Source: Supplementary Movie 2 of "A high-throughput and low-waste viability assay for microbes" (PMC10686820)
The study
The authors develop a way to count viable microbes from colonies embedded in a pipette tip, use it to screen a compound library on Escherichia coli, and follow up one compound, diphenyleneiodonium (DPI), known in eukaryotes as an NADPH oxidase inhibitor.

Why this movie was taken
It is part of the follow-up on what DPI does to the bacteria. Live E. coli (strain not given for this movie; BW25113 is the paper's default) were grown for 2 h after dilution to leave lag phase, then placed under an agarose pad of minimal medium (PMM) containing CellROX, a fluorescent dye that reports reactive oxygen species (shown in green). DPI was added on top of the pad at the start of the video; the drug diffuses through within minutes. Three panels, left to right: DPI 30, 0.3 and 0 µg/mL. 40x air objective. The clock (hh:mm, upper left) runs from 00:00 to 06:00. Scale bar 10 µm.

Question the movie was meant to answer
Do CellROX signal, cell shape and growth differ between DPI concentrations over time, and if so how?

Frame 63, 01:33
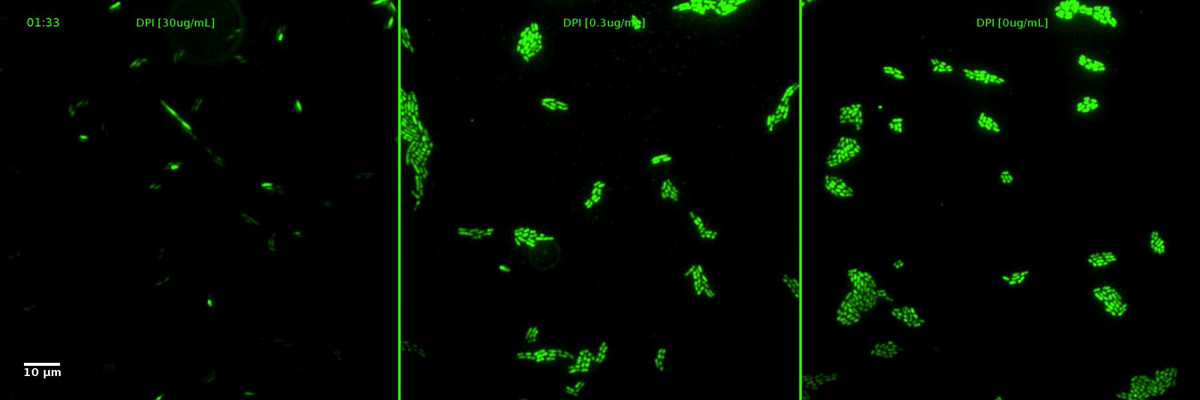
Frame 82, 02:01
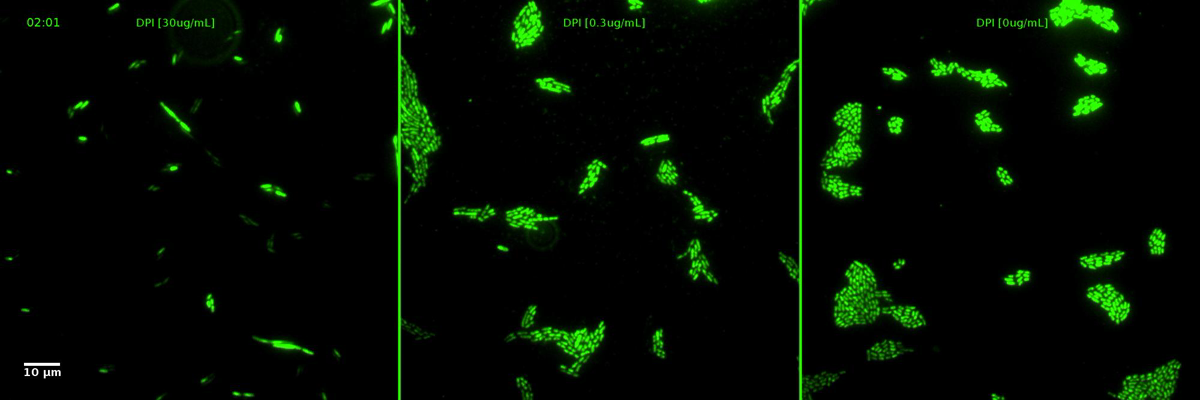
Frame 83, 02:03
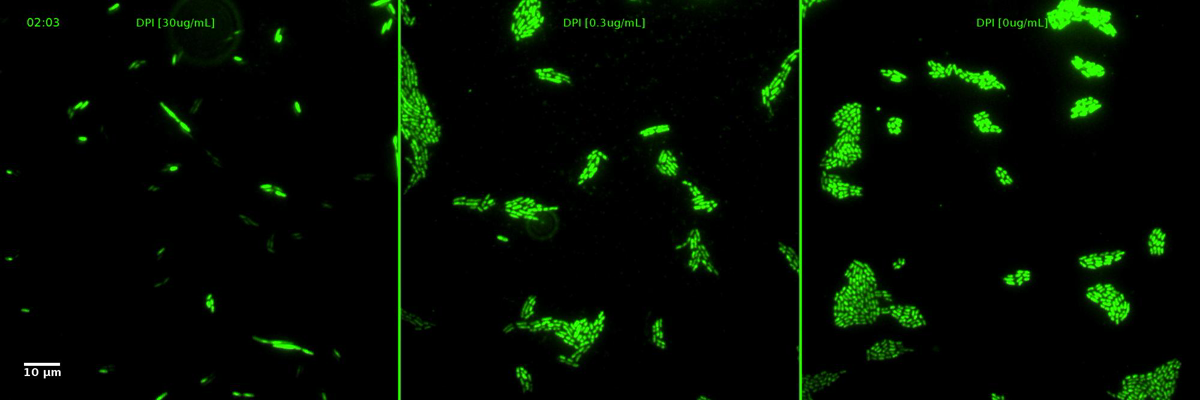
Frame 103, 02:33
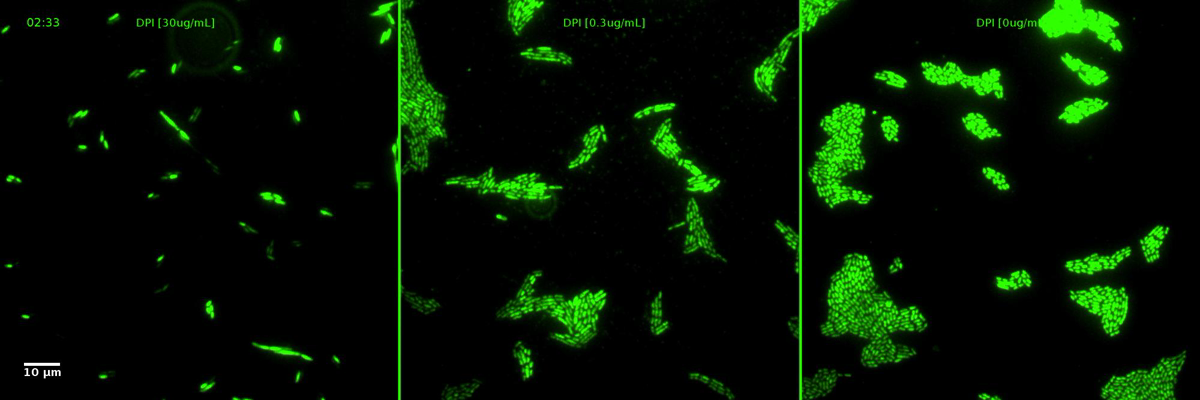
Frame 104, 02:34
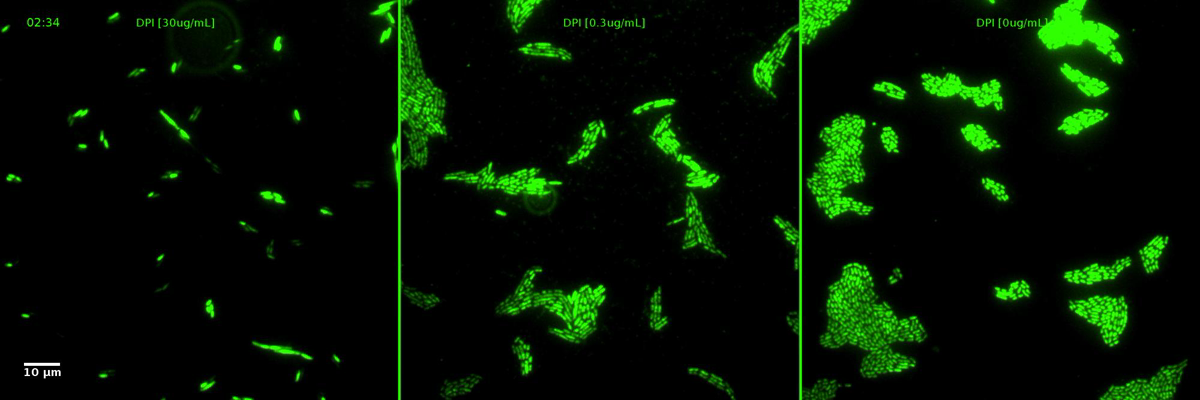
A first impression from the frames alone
Arrested cells switch to high CellROX one at a time, long after growth has stopped. Seen: the cells stop growing by about 00:20 to 00:45 and fade to near darkness by about 01:18. Individual cells then go from dim to bright at different times between about 01:21 and 03:28, stay lit, and do not lengthen. All get the same pad and illumination, so drug arrival alone does not explain a spread of two hours. Known: CellROX Green fluoresces once oxidised and bound to DNA, and many bacterial efflux pumps need proton-motive force. Inference: each cell may cross its own failure threshold, such as collapse of membrane potential or efflux, or envelope leakage letting dye reach DNA. The bright state would then report energetic failure or death rather than a DPI-driven ROS burst. A true delayed oxidative burst remains possible.

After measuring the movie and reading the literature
Drug-arrested bacteria light up at scattered times
In one field of E. coli stopped by a high dose of diphenyleneiodonium, all 24 tracked clusters re-brightened after a shared rise and fade, but their first re-brightening ranged from about 80 to 204 minutes, and what triggers it was not tested.

The cause of the late brightening cannot be decided from this movie: no membrane-potential, permeability, efflux, independent superoxide or no-light test was made in these cells. What can be settled is the timing, in one field at one dose.

E. coli under 30 µg/mL DPI pass through two different brightenings. The first is shared: spots reach half-rise with a spread of 4.3 min, peak near 35 min and fade to about a fifth. The second is scattered: 50 of 56 spots at least double, between 80 and 234 min. Counting clusters, which are safer units, all 24 brighten, and their first onset ranges from 80 to 204 min with no trend across the field. Most lit spots stay lit to 210 min. Untreated cells do not dip (0 of 42), and cells at 0.3 µg/mL brighten steadily to 75 min. Lit and dim cells share a frame, so focus, drug arrival and display do not explain the scatter.

Three measurements go against the reader. The rise is not generally a step: early ones take about 7 min, late ones about 37, and the 20 spots that never saturate about 42. Neighbours usually agree: spread exceeds an hour in only 3 of 17 clusters. Cells at 01:18 are mostly dim, not dark.

The paper shows the same fall and rise, but as a smooth median (Figs S5a, S6a). Here, spots that have already doubled hold 84% of the total rise at 105 min and 91% at 150 min, while those yet to double creep only from about 33-36 to 43-51 grey levels. This split is partly built into the definition of doubling, and some shared creep exists, but the median does hide cells joining at different times.

Two causes remain about equal. A real superoxide rise with cell-specific timing fits the gradual late rises and the authors' oxygen and ascorbate results, though those score killing. Failing dye export or a leaking envelope better explains why an oxidised, DNA-retained dye fell in cells that were not growing, but fits slow rises poorly, and nucleoid contrast showed no change. Light damage is untested.

Staggered single-cell responses are known for kanamycin, polymyxin B and LL37, and dye efflux and leakage are recognised CellROX concerns. What is left as new is the timing of this second rise under DPI: a modest new case, and a caution about reading a median dye curve as a burst. The decisive test is a potential dye, propidium iodide and an independent superoxide reporter in the same cells, plus a tolC mutant.

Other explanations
1) True delayed superoxide rise with cell-specific timing (about 42%, equal to the best guess). For: the authors' reading; anaerobiosis protects at 3-10 µg/mL and ascorbate at 30 µg/mL (Figs S5b, S6d); dose-dependent onset (S6a); gradual rises suit it. Against: those tests score killing, not dye; it does not by itself explain the fade.
2) Photodamage from repeated 488 nm light sensitised by drug or dye (about 8%): no unilluminated control shown, not testable here.
3) Uneven drug arrival (under 5%): first wave sd 4.3 min, no spatial trend in 24 clusters, paper states diffusion within minutes.
4) Focus, drift, halo or display (about 3% for the scatter itself): lit and dim cells share a frame, the untreated panel does not dip. These can distort rise times. 
Bleaching alone for the fade: unlikely because untreated cells rise, but uptake could mask it.

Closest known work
Nearest: PMC5359317 (opened, passages): CellROX Green in E. coli and mycobacteria by flow cytometry; heterogeneous response, dye efflux and permeability named as confounders, dye signal not correlated with killing. Same dye and caution; no time-lapse, no DPI, and it argues for superoxide.
PMC10686820 (opened, source): same movie, same fall and rise as a median; no cell-level timing; read as ROS.
PMC8148219 (opened, passages; same laboratory): heterogeneous single-cell onset of calcium transients under kanamycin; calcium blinks not simultaneous under polymyxin B. Same kind of staggered response; other drugs and reporter.
PMC11774018 (opened, passages): LL37 enters E. coli at different times per cell, more slowly in non-growing cells. Same kind; different agent and probe.
PMC5599662 (opened, passages): DPI is bactericidal; no single-cell ROS imaging in those passages.
PMC4691611 (not opened, search opening only): DPI pro-oxidant in mouse stem cells.
Left as new: the single-cell timing of the second CellROX rise under DPI. No search hit reported it, but the search covers open titles and abstracts only.

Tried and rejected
First alignment drifted 5-6 px late; timings were redone and agreed, with a few px of error possible late. Onset did not follow position, early brightness or depth of fade. Loss of nucleoid pattern in the dim phase: contrast test negative. A general step-like switch: rejected. Touching neighbours an hour apart as a rule: rejected, only 3 of 17 clusters. Spot tracking at 0.3 µg/mL failed; replaced by a tracking-free measure usable to 75 min. An earlier draft said the 25 unsaturated spots had a scatter of 34 min; only 20 of them double. Scripts 1 and 13 failed.

